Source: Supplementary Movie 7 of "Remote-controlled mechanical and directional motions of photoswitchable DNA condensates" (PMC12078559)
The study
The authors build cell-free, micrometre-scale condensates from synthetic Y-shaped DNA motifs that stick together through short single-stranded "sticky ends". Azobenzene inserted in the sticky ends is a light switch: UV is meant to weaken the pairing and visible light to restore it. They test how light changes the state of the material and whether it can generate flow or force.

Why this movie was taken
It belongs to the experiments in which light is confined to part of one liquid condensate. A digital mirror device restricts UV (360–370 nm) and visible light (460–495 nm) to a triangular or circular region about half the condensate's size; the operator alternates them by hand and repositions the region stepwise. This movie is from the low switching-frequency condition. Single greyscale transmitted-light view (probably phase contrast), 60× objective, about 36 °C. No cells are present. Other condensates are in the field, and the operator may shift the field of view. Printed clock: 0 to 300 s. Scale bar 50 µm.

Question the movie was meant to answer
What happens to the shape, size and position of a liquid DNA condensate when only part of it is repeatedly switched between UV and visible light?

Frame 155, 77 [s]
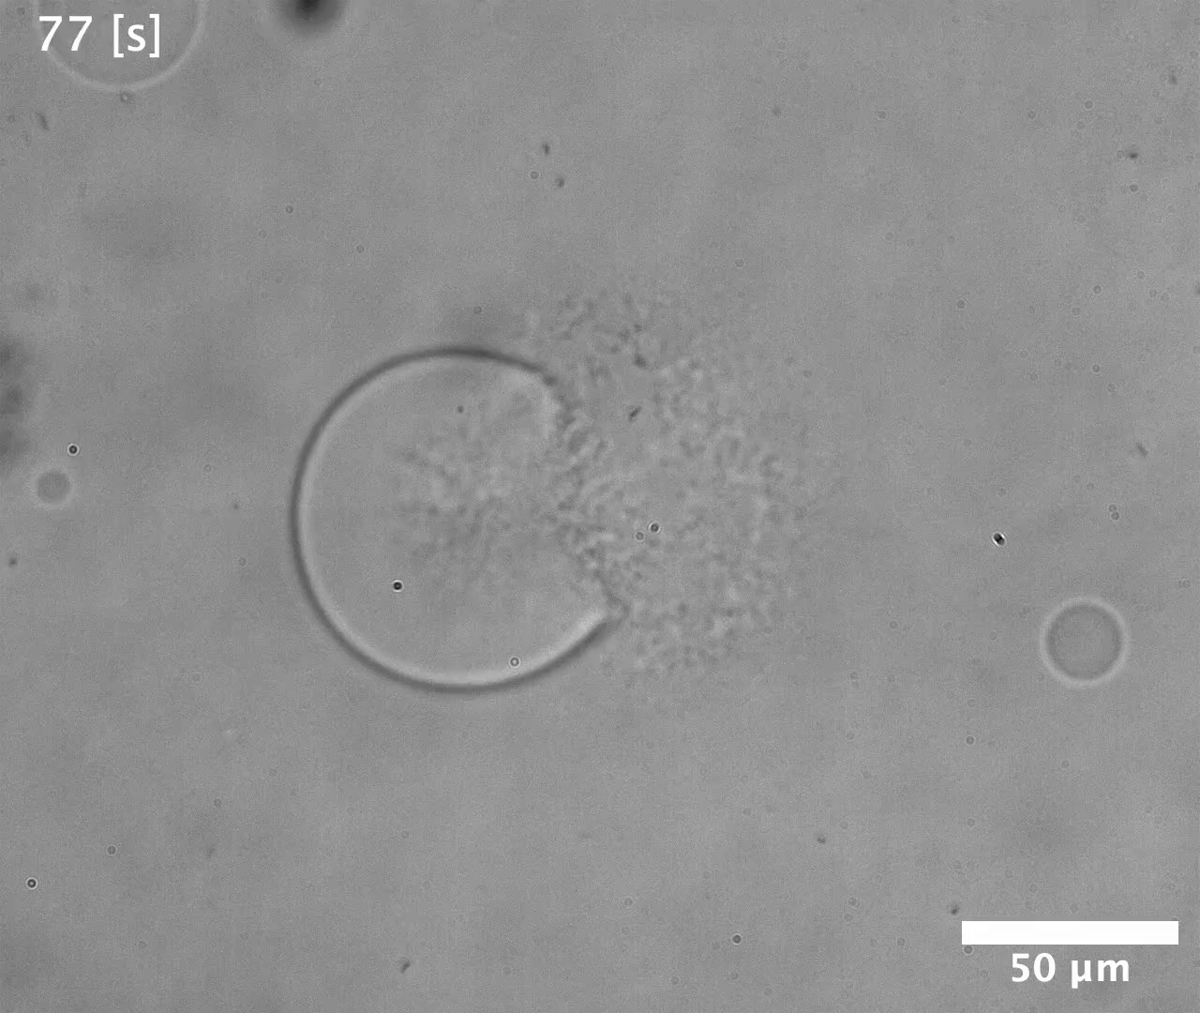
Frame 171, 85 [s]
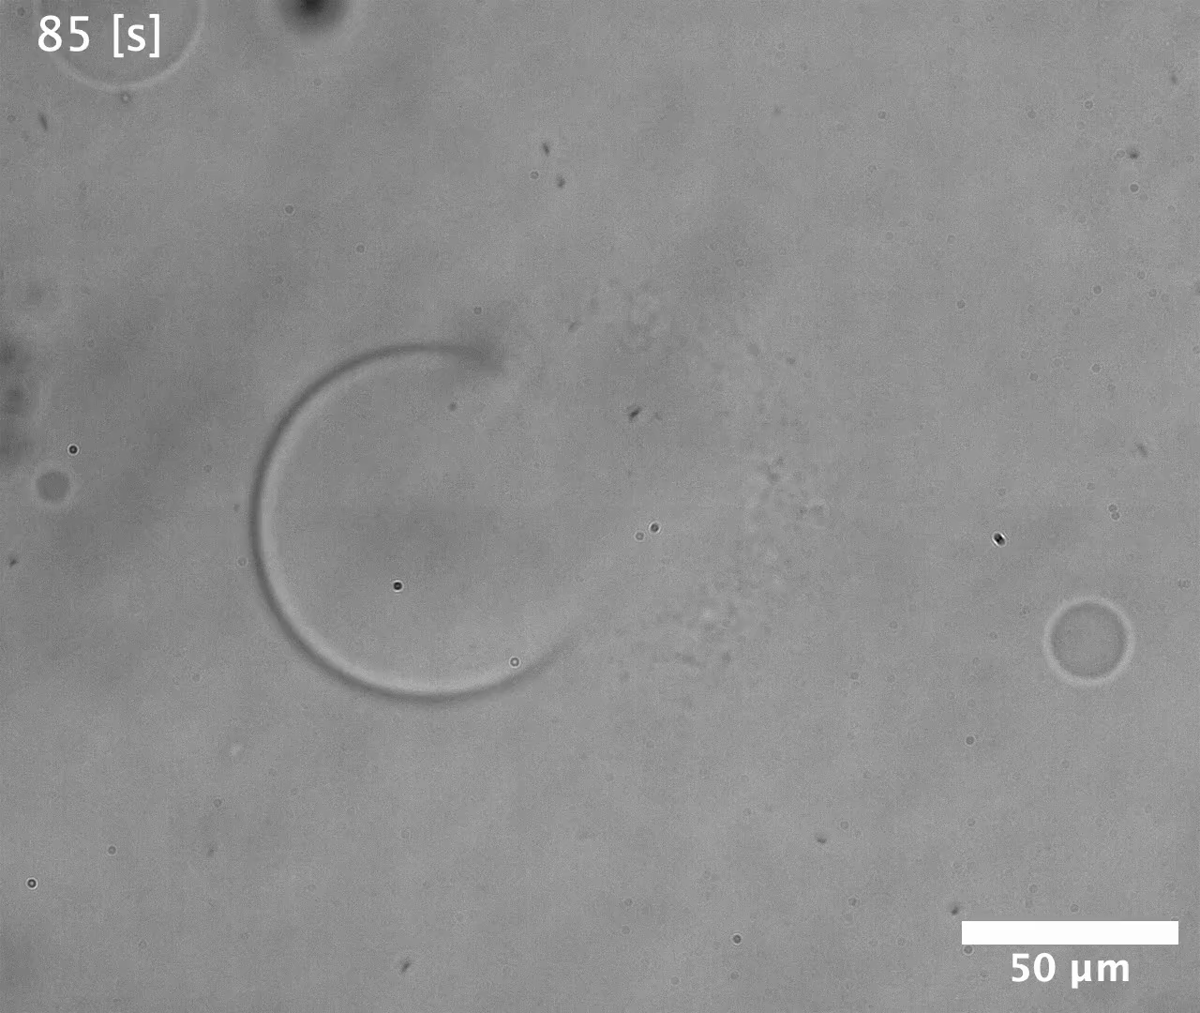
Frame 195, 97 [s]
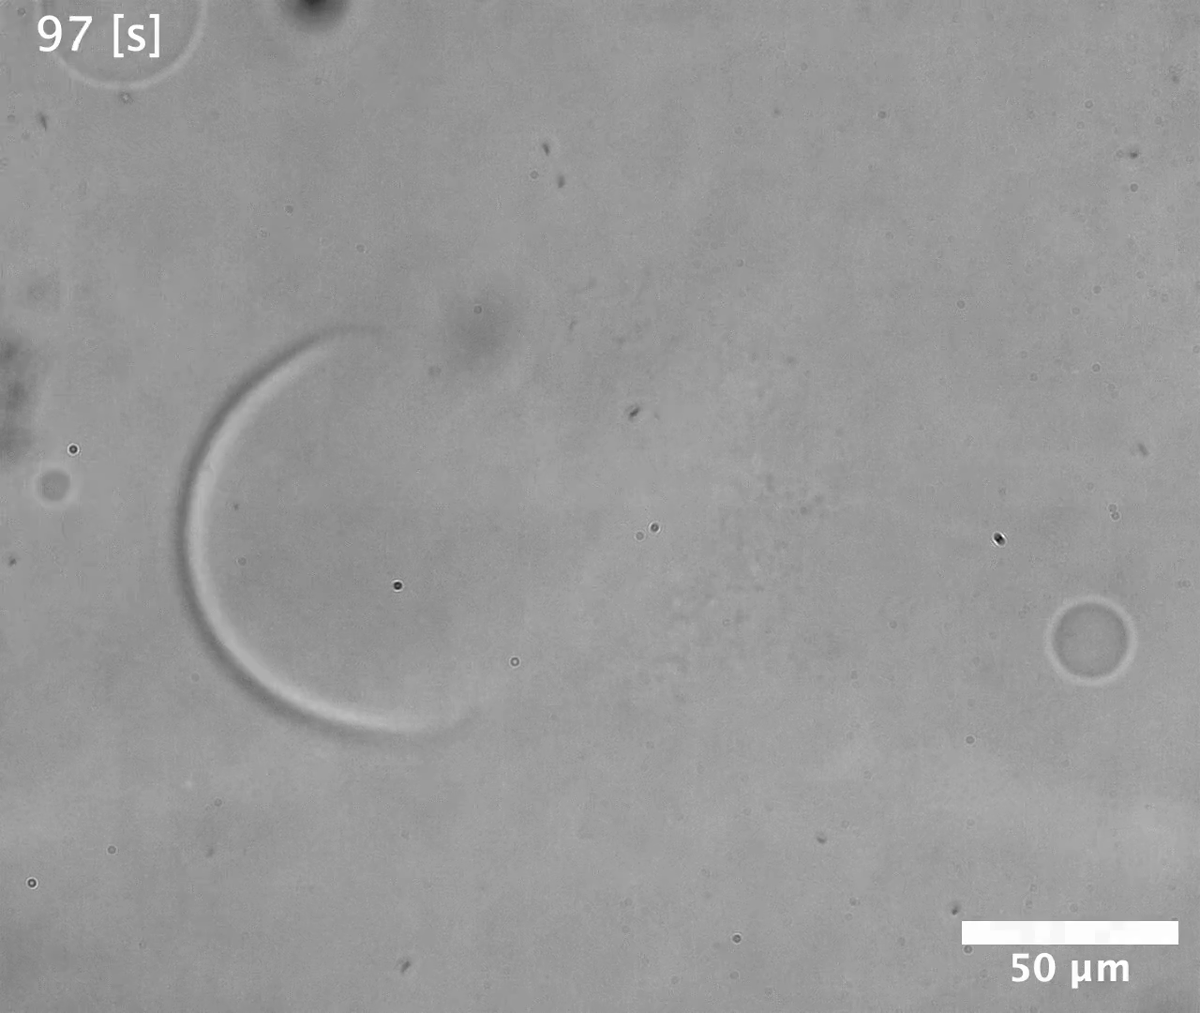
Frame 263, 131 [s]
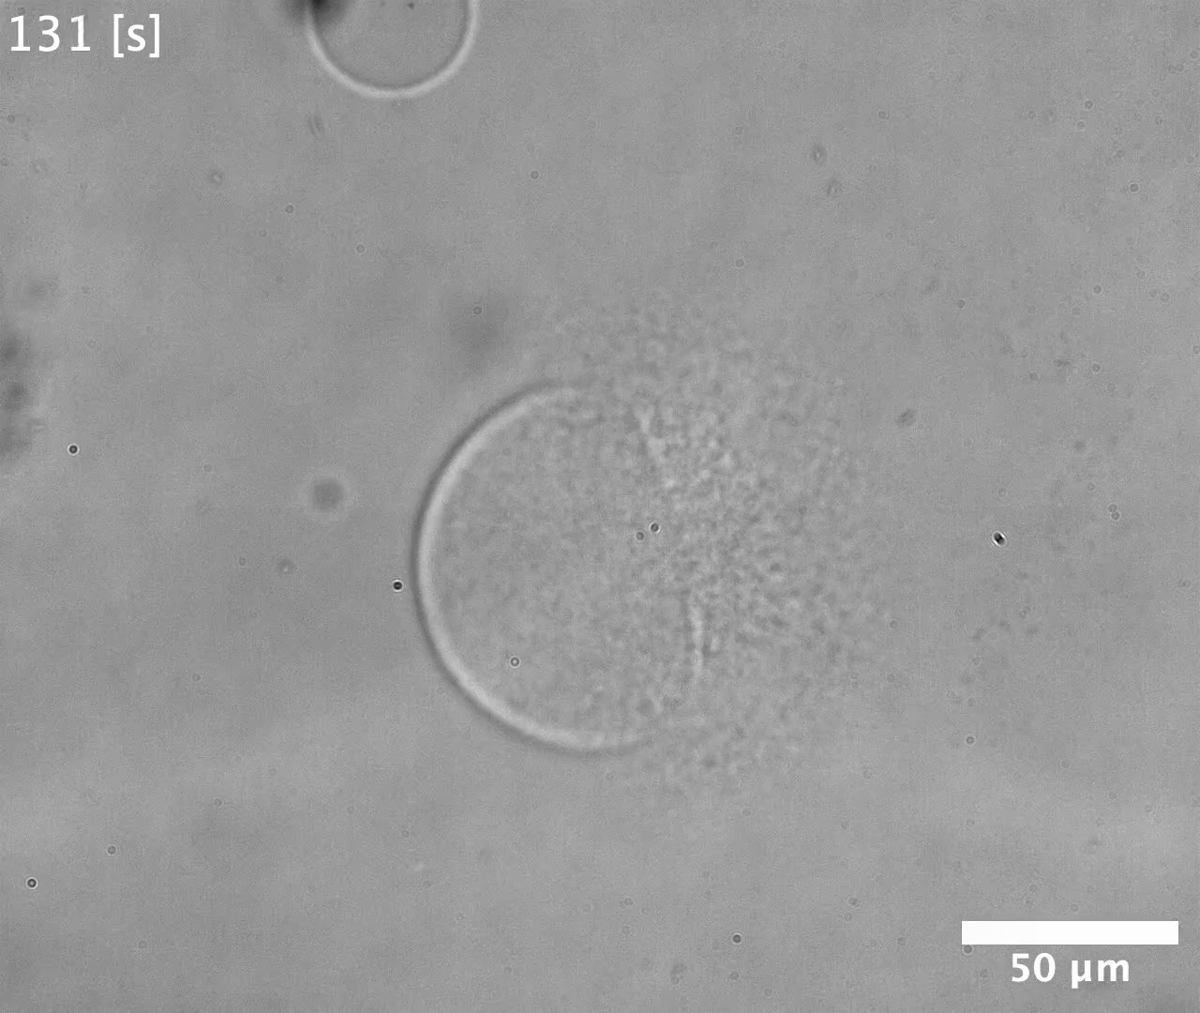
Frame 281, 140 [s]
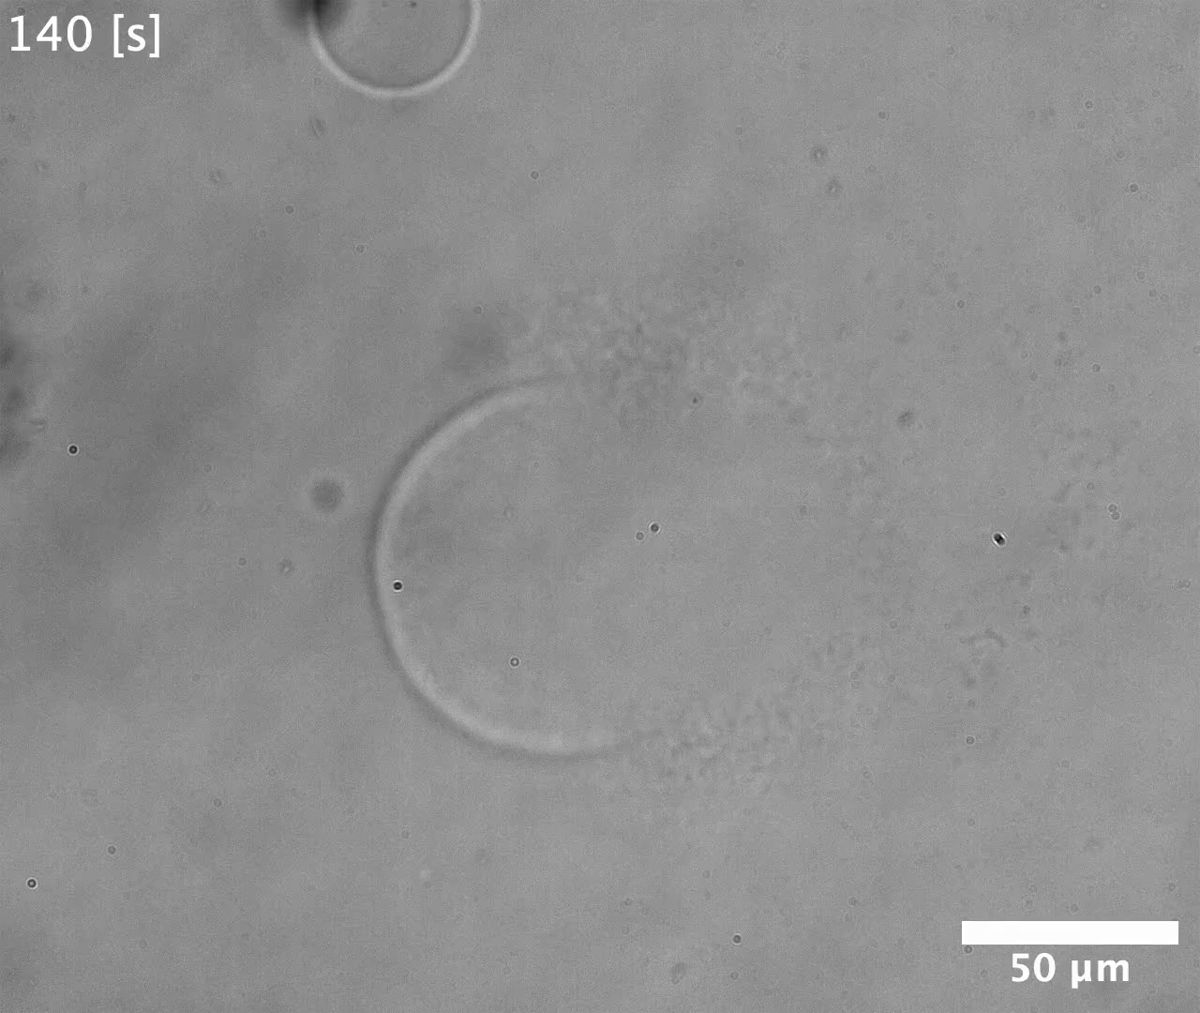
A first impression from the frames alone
A boundary regrows across the lit face in the dark, before any visible-light dose. Seen: with no flash after 84 s, a thin curved outline spreads across the dissolved face, so that by 120 s the remainder is an almost closed egg. Comparable faint inner arcs appear near both ends at 197 s and hooks at both corners at 26-31 s, each in a dark interval. Known: cis azobenzene relaxes thermally far more slowly than tens of seconds under reported conditions, so the switch alone should not restore pairing. Inference: bonded trans motifs may exchange into the lit region, a second cis-rich liquid may separate from the trans-rich one, or the transmitted imaging lamp may itself slowly drive cis back to trans. If real, illumination creates a metastable mixture that demixes on its own, not a simple on/off dissolution.

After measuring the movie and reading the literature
UV-cut droplet edge sharpens before visible light
In one long pause after UV had dissolved one side of a liquid DNA droplet, the blurred cut edge became a sharp line at its two ends, though not in the middle, before the visible-light pulse was given; why it did so is untested.

What cannot be tested comes first. The movie has no red-filtered control, fluorescence or depth stack, so the cause of the edge is open.

A UV pulse confined to one side of a liquid DNA droplet dissolves that side. The first reader saw an outline grow over the cut side in the dark. No dose falls between 84 and 121 s. In that gap a thin line at the ends of the cut face rises from the empty level to 8-10 grey levels. It begins while the stage is still, and after the visible dose it forms the border of the speckle. It is an edge of the material.

The outline does not close: about 30 um in the middle stays empty. Nor does it regrow toward the light: the face retreats 2-3 um while the far rim moves 11 um the same way. The lit area stays close to control in texture, with a slight rise at the end, and turns granular only after the visible dose.

The repeat is weaker than I first wrote. A face edge is visible before the next dose in 5 of 11 gaps after UV, corner hooks alone in one, and nothing in five. Strengthening over time is measured in 1 of 11. In the first gap a faint response fades instead. In another, an edge is present under the UV cube, but most of it does not strengthen, and a further UV dose does not remove it.

The likeliest account is recovery of an ordinary liquid surface as released DNA leaves, starting where escape is easiest; outflow is inferred. Stray visible light is a serious rival: four of the five edges were judged with the visible cube in place, and the measured line follows the cube change by a few seconds. The edge under the UV cube argues against cube leakage as the only cause, but the imaging lamp is always on. A change of focus or droplet shape may add contrast, since the far rim fades meanwhile. A cis-rich second liquid has no specific support.

The source paper draws the cut remainder with a definite edge, shows a panel from inside the gap and plots the drift away from the light. I found no mention of the sharpening itself. Movies 8-10 gave no clean repeat, 0 of 3. Searches found no direct precedent. What remains is a small detail: in one gap, the ends of the cut face sharpened before visible light was applied.

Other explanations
1. Imaging lamp or visible leakage drives some cis back to trans: about 22%, raised. For: 4 of the 5 face edges (241, 309, 399, 581) have the visible cube in place at the time of judging, and the line at 99-104 s follows the cube change at 95-96 s; the authors dim the bright field in T_D work for this reason. Against: edge at 355-363 under the UV cube; no speckle burst until the dose. The lamp is on under both cubes, so it is not excluded.
2. Focus or droplet shape change: about 10%. For: the far rim's dark fringe weakens from -29 to -14 (frames 195-219); the operator moves the field after 221, when contrast rises most. Against: growth is already measured at 203-221 with a still stage; reference ring similar; line becomes the speckle border.
3. Demixing into a cis-rich second liquid: about 6%. No second boundary or droplets seen before visible light; composition untested.
4. Spontaneous thermal relaxation: below 2%; no recondensation in the paper's 5 h dark control at 53 C, a different sequence and temperature.
5. Processing artefact: not the whole effect; the line is seen without flat-fielding and moves against fixed dust. The UV-cube flat is noisier, so exact onset is uncertain.

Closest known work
PMC12078559 (source, opened): nearest. Same movie, unfurling and closing cycle, drift away from the light after UV. Left as new: only the measured strengthening of the cut edge's two ends before Vis, in one gap.
PMC11082165 (opened, passages): condensates move along gradients toward dissolution with intact interfaces; no light, no re-sharpening, and the opposite direction.
PMC10907372 (opened, passages): reversible dissolution and growth of DNA nanostar condensates by strand displacement; not local.
PMC12887606 (opened, passages): RNA droplets dissolving from the surface; DMD used for cages.
PMC10275875, PMC11350047 (seen only in search results): vacuoles and division of DNA droplets.
Six searches found no direct precedent, in titles and abstracts of open papers only.

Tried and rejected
Tanh fits across the face hit width bounds, so no interface width is claimed. Radial fits to the reference droplet often lost the centre; crops used instead. Template registration falls to 0.73 by frame 241, so no advance or retreat is claimed after 221. My earlier claim that sharpening recurs in three other intervals did not survive a check: edges recur, the time course does not. My earlier claim that a new UV dose weakens the edge is also narrowed: the gap-1 corner drops (14.9 at frame 63 to 3.6 at 71, a check, partly rim displacement), but the edge at 355 is still there at 361 after the 357-359 dose. The gap-1 faint face edge in averaged images is weak and fading.

